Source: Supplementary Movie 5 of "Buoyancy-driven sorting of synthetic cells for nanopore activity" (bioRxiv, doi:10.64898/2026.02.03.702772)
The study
The authors work with giant unilamellar vesicles (GUVs), cell-free lipid vesicles used as synthetic cells, and look for ways to assess whether pores in their membranes are functional. The GUVs are filled with raffinose and placed in a lighter, glucose-based medium, so at the start they sit at the bottom of the observation chamber.

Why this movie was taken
To follow individual GUVs after adding cholesterol-modified 12-helix-bundle DNA origami pores. Cyan is the GUV membrane (99 % DOPC, 1 % Atto488-DOPE). Purple is a fluorescent dye in the surrounding solution, used to probe dye entry; the movie legend says Alexa Fluor 647, the matching figure legend Alexa Fluor 546. The pores are not shown in a separate colour. Four positions are tiled two by two, each with a confocal overlay (left) and a greyscale transmitted-light view (right). The imaged plane is near the chamber bottom. The clock (h:min) runs from 00:00 to 02:26, about 1 min per frame. Scale bars 100 µm.

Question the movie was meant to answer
Do individual GUVs exposed to the DNA pores change over time, in which respects, and do all of them behave alike?

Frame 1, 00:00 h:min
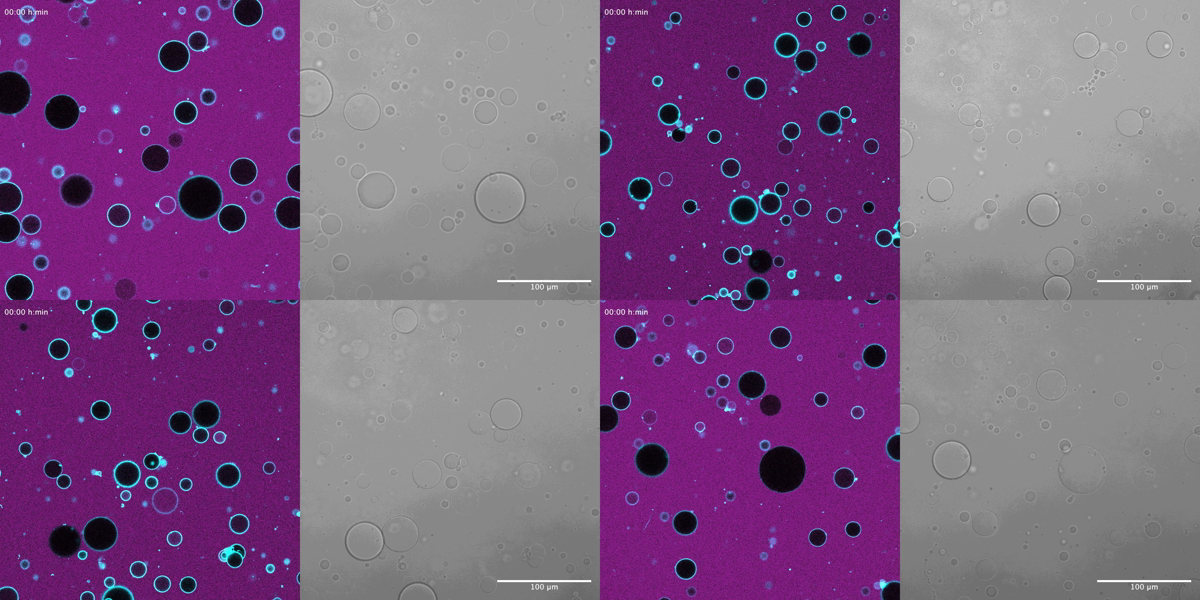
Each GUV is a lipid-only compartment, a DOPC bilayer reported by Atto488-DOPE, enclosing raffinose in a glucose medium. An intact bilayer passes water but holds back sugars and the hydrophilic dye outside, so the denser raffinose lumen keeps the vesicle on the chamber floor. The DNA origami pores should anchor through their cholesterols and, where they span the bilayer, open a water-filled channel. Dye could then diffuse in while raffinose and glucose exchange, so a permeabilised GUV should lose its excess density as well as its dye exclusion. The movie tests whether this happens, and in which vesicles.

At the start most GUVs still act as sealed compartments: the larger ones have nearly black lumens against the dye-filled medium, and their round outlines give no sign of collapse. Many vesicles share this near-floor plane, as expected for raffinose-loaded GUVs. In transmitted light several large ones have crisp rims, consistent with a lumen that refracts differently from the medium.

The population is already uneven. Some vesicles, mostly small, have a dim dye signal inside, which may be early leakage or dye blurred in from above and below a small lumen. Membrane label also varies, and a few dark lumens barely show a rim, probably because of focus or uneven lipid labelling. Pore insertion itself cannot be seen.

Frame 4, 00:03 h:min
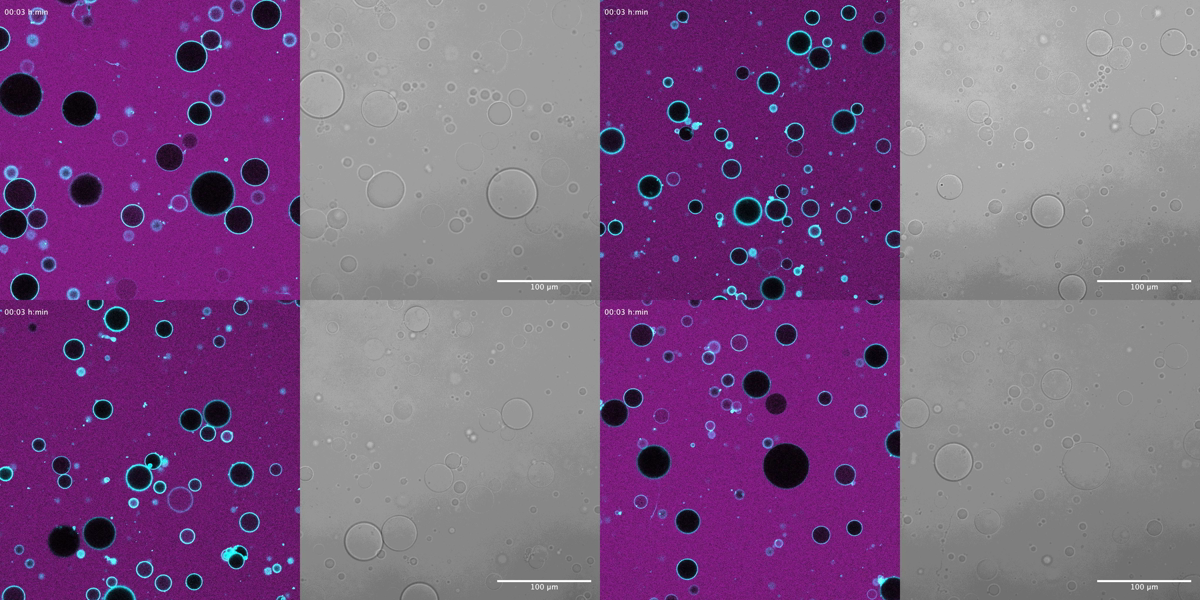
One GUV in the upper-right position has lost its barrier within minutes while its neighbours hold theirs. Its lumen, nearly black at 00:00, already admits dye by 00:01 and by 00:03 is only a faint shadow, almost matching the medium. Its outline in transmitted light fades too, as expected if raffinose and glucose exchange and the refractive difference disappears. A cluster of DNA pores could do this, but such rapid filling also fits a larger membrane defect or rupture, especially since its rim was barely labelled. Drift out of focus is a weaker alternative.

Most large GUVs, including the biggest, remain dark and round, so they show no detectable dye entry yet. A mid-sized GUV in the lower-left position has a sharp rim and a lumen near medium level in both frames. That favours real permeability before recording began, rather than blur, for at least some of the filled vesicles. The shared sideways shift of neighbours probably reflects drift or flow, not individual responses.

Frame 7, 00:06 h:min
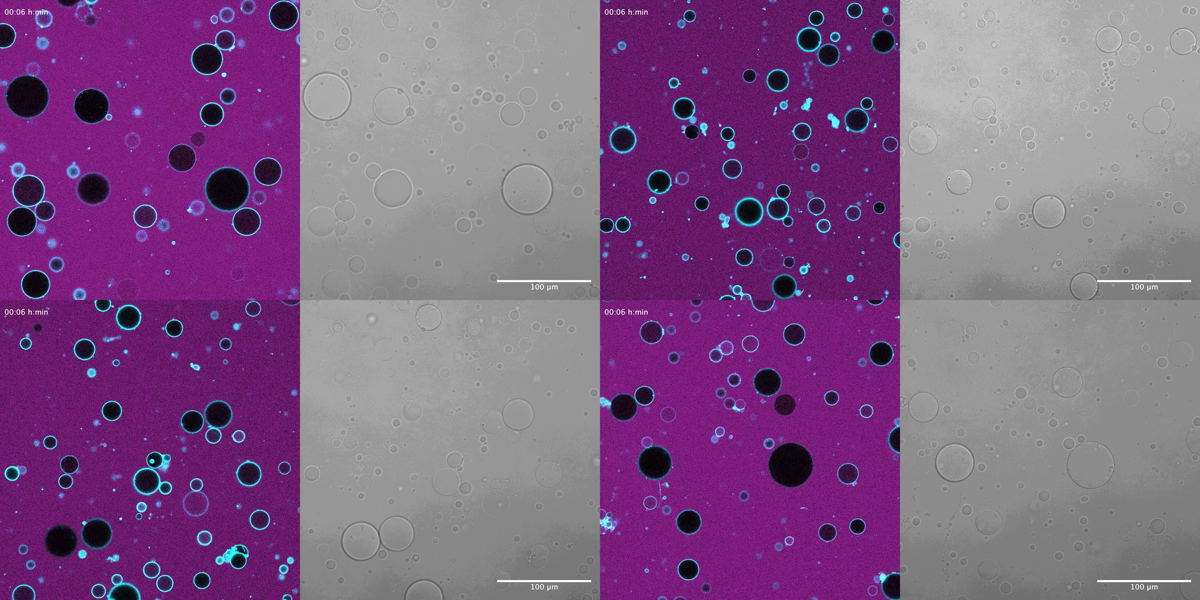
Several mid-sized GUVs admit dye gradually while keeping closed, round membranes, which looks more like leakage through small openings than bursting. In the upper-left position, the vesicles flanking the largest GUV, and one near the opposite edge, already held 20–30 % of the medium's dye level at 00:03 and gain a further 5–13 % by 00:06. Their leaks therefore opened before or just as recording began. A weakly labelled GUV near the bottom, already mostly filled, comes close to matching the medium. This slow rise is what a limited number of open DNA pores would give, though other membrane defects could leak similarly.

The largest GUVs remain dark. With equal pore density, a larger vesicle should fill more slowly because it has more volume per membrane area, although with another DNA channel larger vesicles filled faster [PMC5036142]. Size cannot be the whole explanation here either: a smaller, sharply rimmed GUV in the same position stays nearly black while larger neighbours brighten, so the number of working pores probably differs between vesicles. Bright lipid aggregates newly visible in the upper-right position probably drifted in, and none of the larger GUVs there has visibly collapsed.

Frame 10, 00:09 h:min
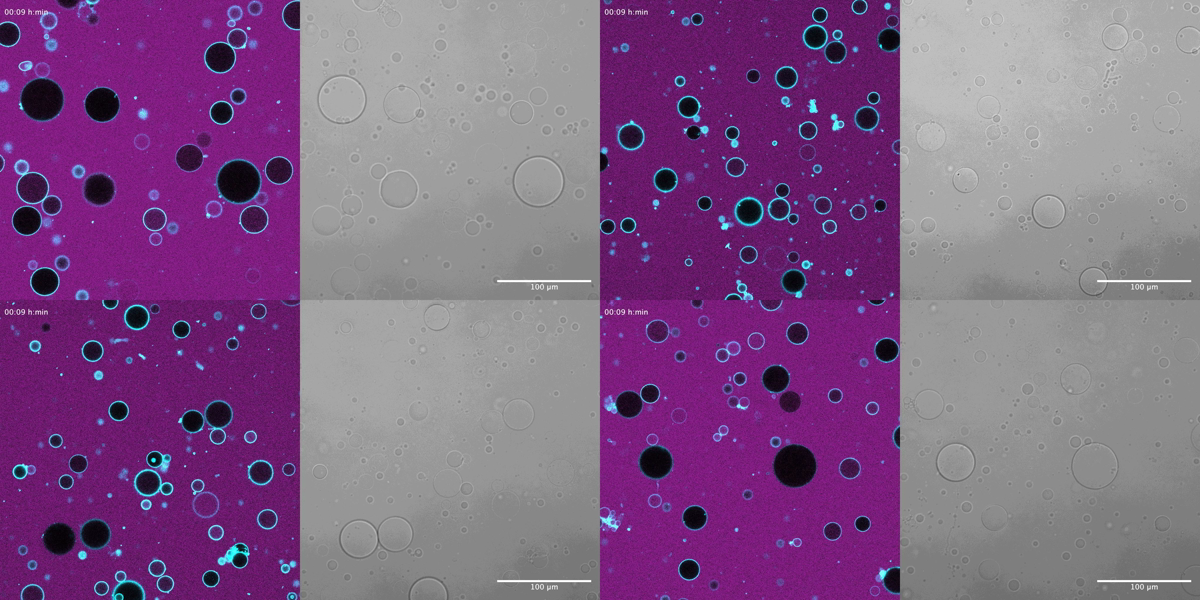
Dye entry continues in the GUVs that were already leaking, and in one of them it is speeding up, while their sealed neighbours still exclude dye. In the upper-left position, the vesicle just below the largest GUV climbs from about a third to half of the medium's level in these three minutes, faster than before. The one on the other side of the largest GUV, and a smaller one between the large vesicles, gain only 4–6 %. All stay round with continuous rims. This is sustained leakage through openings that remain available, not a brief tear that reseals, and the acceleration suggests that one membrane is gaining openings.

The clearest comparison is a pair of touching GUVs of similar size near that field's edge. One keeps filling while the other stays nearly black. They share the same medium, so the difference must lie in the membranes, probably in how many working pores each has gained, although pre-existing defects remain possible. The weakly labelled GUV near the bottom is now almost indistinguishable from the medium.

Leaking GUVs still share the imaged plane and mostly drift along with sealed ones, so no loss of sedimentation is evident yet. The largest GUVs show no clear dye entry.

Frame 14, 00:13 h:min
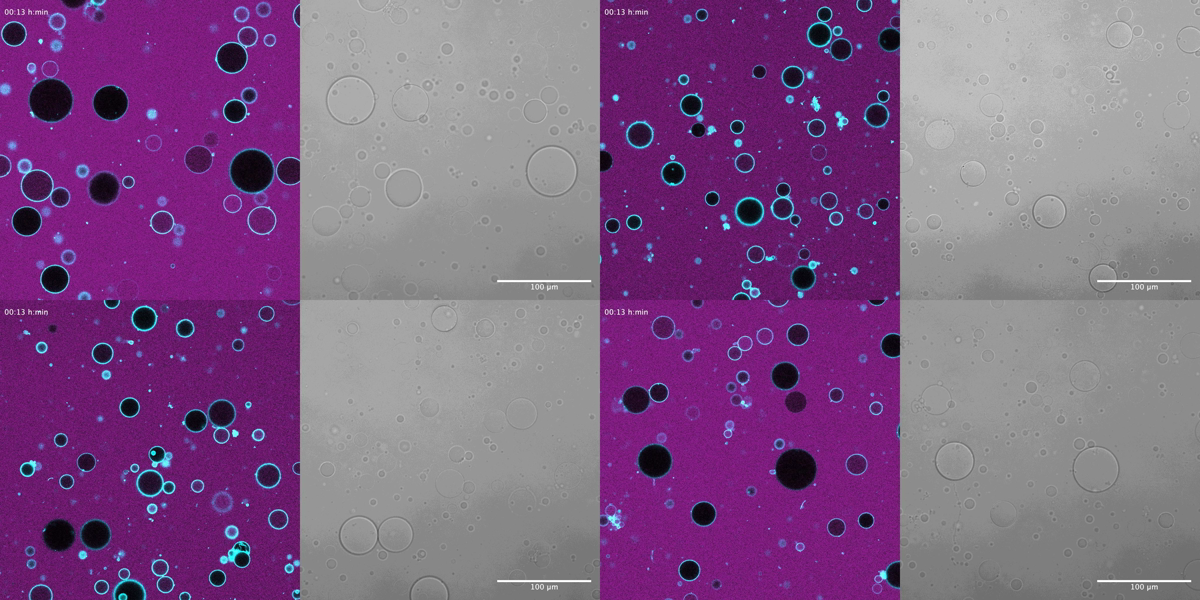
The leaking GUVs fill at different and not always steady rates, so each vesicle seems to have its own, changing membrane permeability. In the upper-left position, the GUV just below the largest one jumps from half to about 80 % of the medium's dye level between 00:09 and 00:12, then levels off. With a fixed number of pores influx should slow as the gradient shrinks, so its permeability rose, by pores being added or a defect widening. The similar-sized one on the other side barely gains and is still clearly darker. In the touching pair, one keeps filling and its neighbour stays nearly black. Rims remain closed and round, so the membranes survive. The largest GUVs still exclude dye.

A first hint of lost sedimentation may come from the already filled GUV in the lower-left position. Over these four minutes its rim blurs, its cross-section shrinks and it drifts farther than nearby vesicles. That would fit lift-off after raffinose exchanged for glucose, with the plane now cutting nearer its underside. One blurred vesicle is weak evidence, since flow could also lift it, and most leaking GUVs remain in focus.

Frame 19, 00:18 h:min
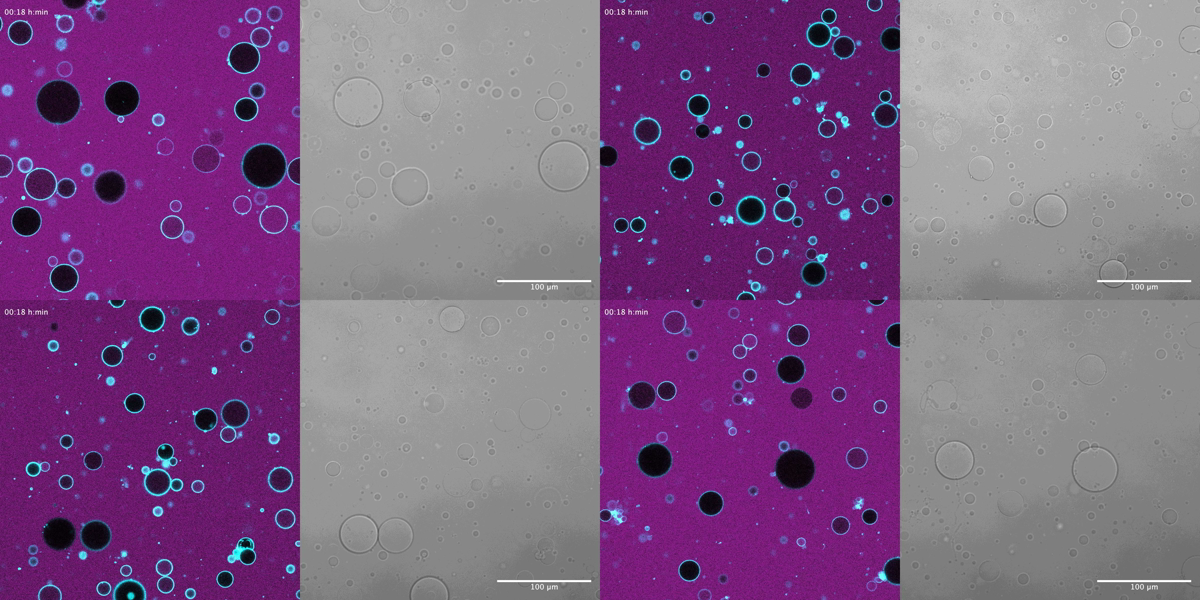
One of the largest GUVs in the upper-left position has begun to leak. Its lumen, nearly black at 00:13, brightens slightly over five minutes while the membrane stays round. Its transmitted-light outline weakens more, by about a quarter, as if raffinose and glucose exchange ahead of the dye. A mid-sized GUV lower in that field also starts around 00:16 and doubles its faint dye level by 00:18. The still larger vesicle across the field and the dark neighbour beside the leaking one show no clear dye entry. Such delayed onsets fit a lag between pore binding and perforation, as seen with another DNA pore [PMC5036142]. Slow filling continues elsewhere, as in the mid-sized GUV touching a darker vesicle in the lower-left position, while the large touching pair there still largely excludes dye.

The lift-off suggested earlier gains support: the filled, blurring GUV in the lower-left position grows fainter and is gone from the plane by 00:18, while nearby vesicles stay. Loss of excess density after raffinose–glucose exchange would explain this, but rupture or flow cannot be excluded. Many other filled GUVs remain near the floor, so dye equilibration need not bring prompt lift-off.

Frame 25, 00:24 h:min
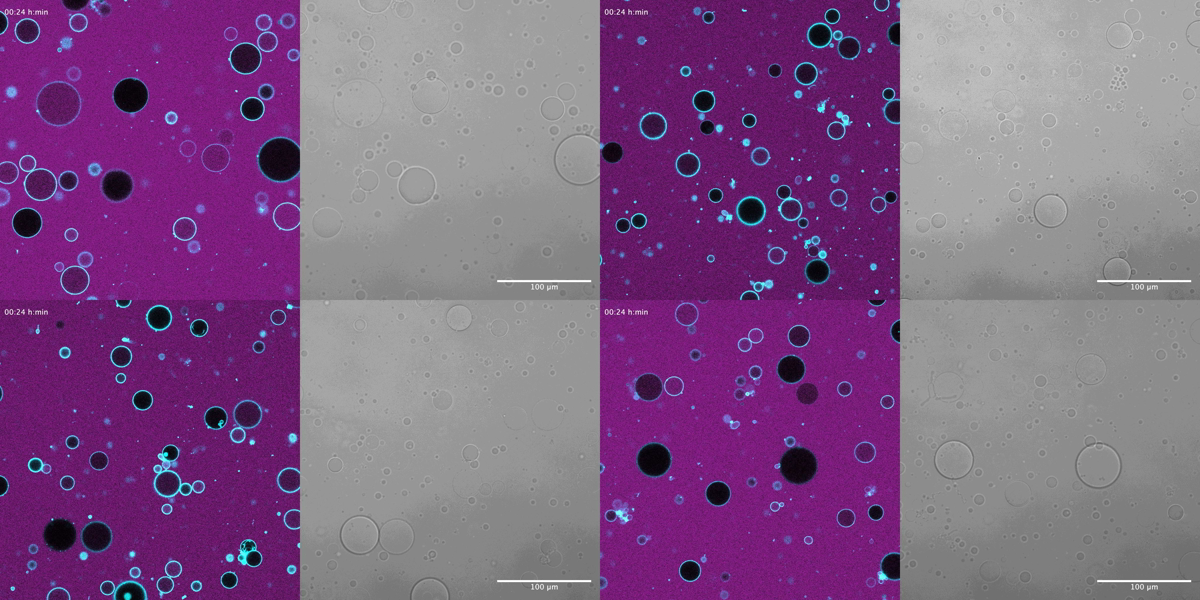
The large GUV in the upper-left position that had just begun to leak now fills abruptly. Its lumen brightens only gradually until about 00:22, then climbs from under a third to three quarters of the medium's dye level within two minutes. With a fixed number of pores, influx should be fastest at first, and influx through another DNA pore was usually exponential [PMC5036142], so this acceleration means permeability increased. Additional DNA pores inserting is one explanation; a larger membrane defect is another. Its membrane stays round and about the same size, which argues against collapse.

Its transmitted-light outline has already lost half its strength by 00:22, before the dye surge, so sugars probably exchange first. It remains in the plane.

Two mid-sized GUVs fill quickly too: the one lower in that field rises from a fifth to about two thirds of the medium, and one in the upper-right position, black at 00:17, reaches nearly half. In the lower-left touching pair, one partner starts a slow leak at about 00:20. The dark vesicle beside the newly filled one still excludes dye. The biggest GUV has gained at most a trace, though its outline is about a third weaker than at the start.

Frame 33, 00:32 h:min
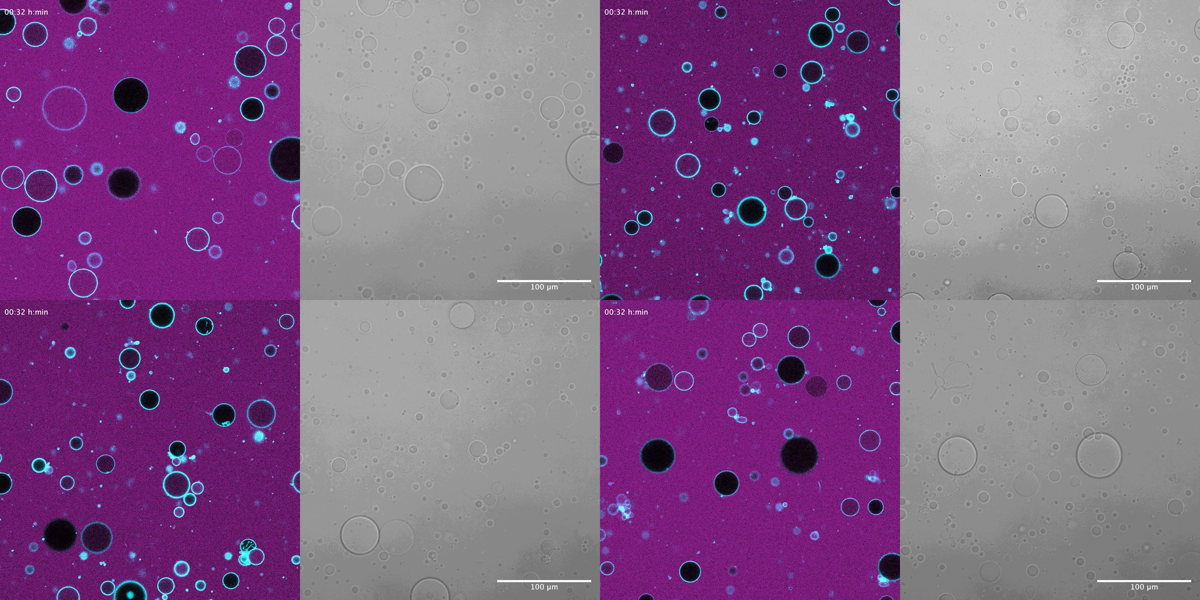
The GUVs continue to diverge, and the touching pair in the lower-left position now shows it best. One partner leaks slowly, its lumen lifting from a fifth to about two fifths of the medium's dye level while its transmitted-light outline falls to about a third of its early strength. The other stays dark with a crisp rim. As both face the same medium and have similar volumes, the difference probably lies in how many conducting pores each membrane holds, though other defects are possible. The outline fading well ahead of the dye suggests that sugars exchange faster.

The large GUV that filled abruptly in the upper-left position has settled close to the medium's dye level, as expected once the gradient is nearly spent. Its membrane stays round and similar in size, so it survived whatever raised its permeability. It is still in the plane about eight minutes later, so dye equilibration does not bring prompt lift-off. The mid-sized leaker lower in that field is almost equilibrated too, while the biggest GUV there creeps upward only slightly. The two largest GUVs in the lower-right position still exclude dye, while smaller neighbours there hold intermediate levels and gain a further 7–10 %.

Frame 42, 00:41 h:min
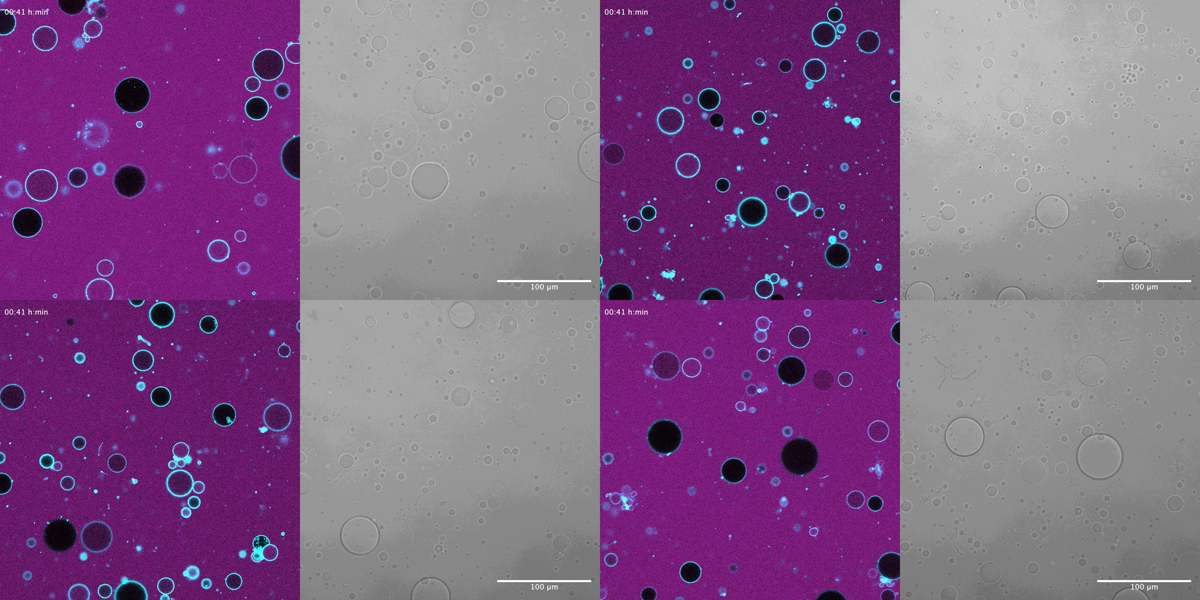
The large GUV in the upper-left position that filled abruptly is now probably leaving the chamber floor, the clearest sign yet that permeabilisation costs a vesicle its excess density. Its dye-equilibrated section stays sharp until about 00:36, then blurs and shrinks progressively to a fuzzy patch by 00:41, as expected if the plane cuts ever closer to its underside. A sudden rupture should not give such orderly shrinkage, though slow collapse or flow-driven lifting remains possible. A smaller filled GUV near that field's edge blurs and shrinks similarly. The lag of roughly 15 minutes after abrupt filling may reflect the last sugar exchange, weak buoyancy or adhesion.

Sideways drift does not separate leaky from sealed vesicles. In the upper-left position several filled GUVs move about 20–25 µm while most dark ones hardly move, but a large black GUV in the lower-right position moves about 22 µm and some filled ones stay put, so local flow and adhesion probably decide this.

A new leak starts in a brightly rimmed upper-right GUV: black until about 00:35, it holds over a third of the medium's dye by 00:41, with its transmitted-light outline more than halved. The two largest GUVs in the lower-right position still exclude dye and stay in plane.

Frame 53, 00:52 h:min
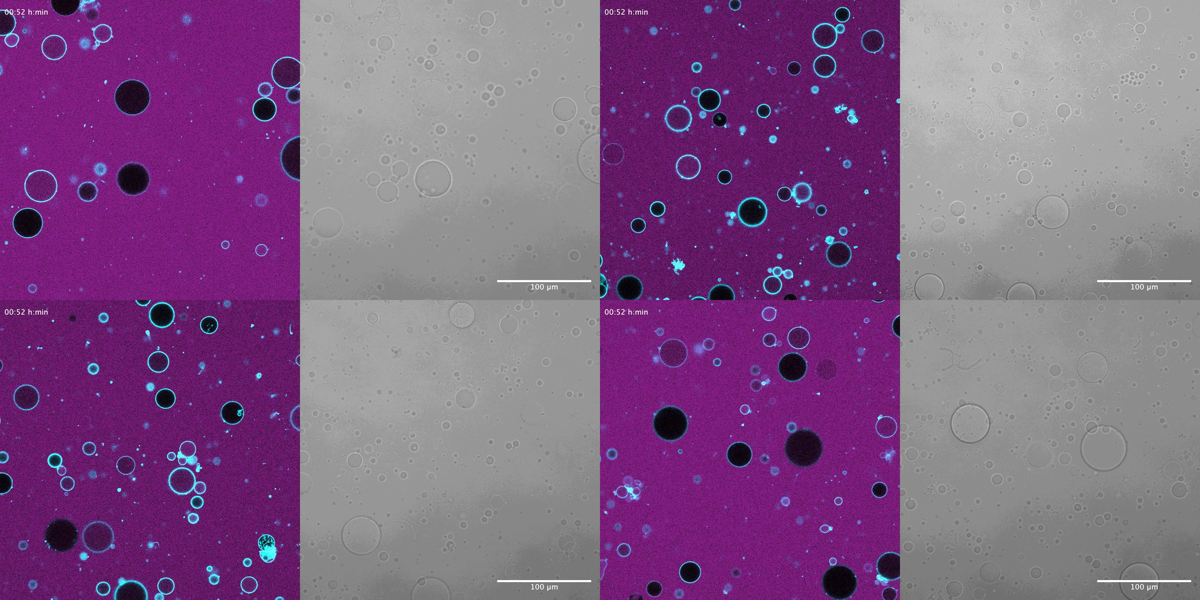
Permeabilisation is still starting in new GUVs, while those that filled earlier are leaving the floor. In the upper-right position, a large vesicle that held only a trace of dye at 00:41 fills faster from about 00:45 and reaches nearly two fifths of the medium's level by 00:52. Its transmitted-light outline, already halved at the start of this rise, fades further while its membrane stays round, so sugars probably exchange through the same openings. A large black upper-left GUV starts to leak at about 00:48 and is visibly dim by 00:52. The biggest GUV in the lower-right position also begins to brighten slightly, whereas the next largest stays dark. The formerly sealed partner of the touching pair in the lower-left position now leaks too, rising to about a quarter. Such late onsets suggest that pores are still inserting or clustering, though slow defect formation remains possible.

In the upper-left position, the fuzzy patch disappears by about 00:45, and another filled GUV blurs, shrinks and vanishes by about 00:50. A filled vesicle in the lower-right position likewise disappears while its dark neighbour stays, supporting density-driven lift-off over a general flow. One large filled GUV in the upper-left position remains sharp, so dye equilibration alone does not predict departure.

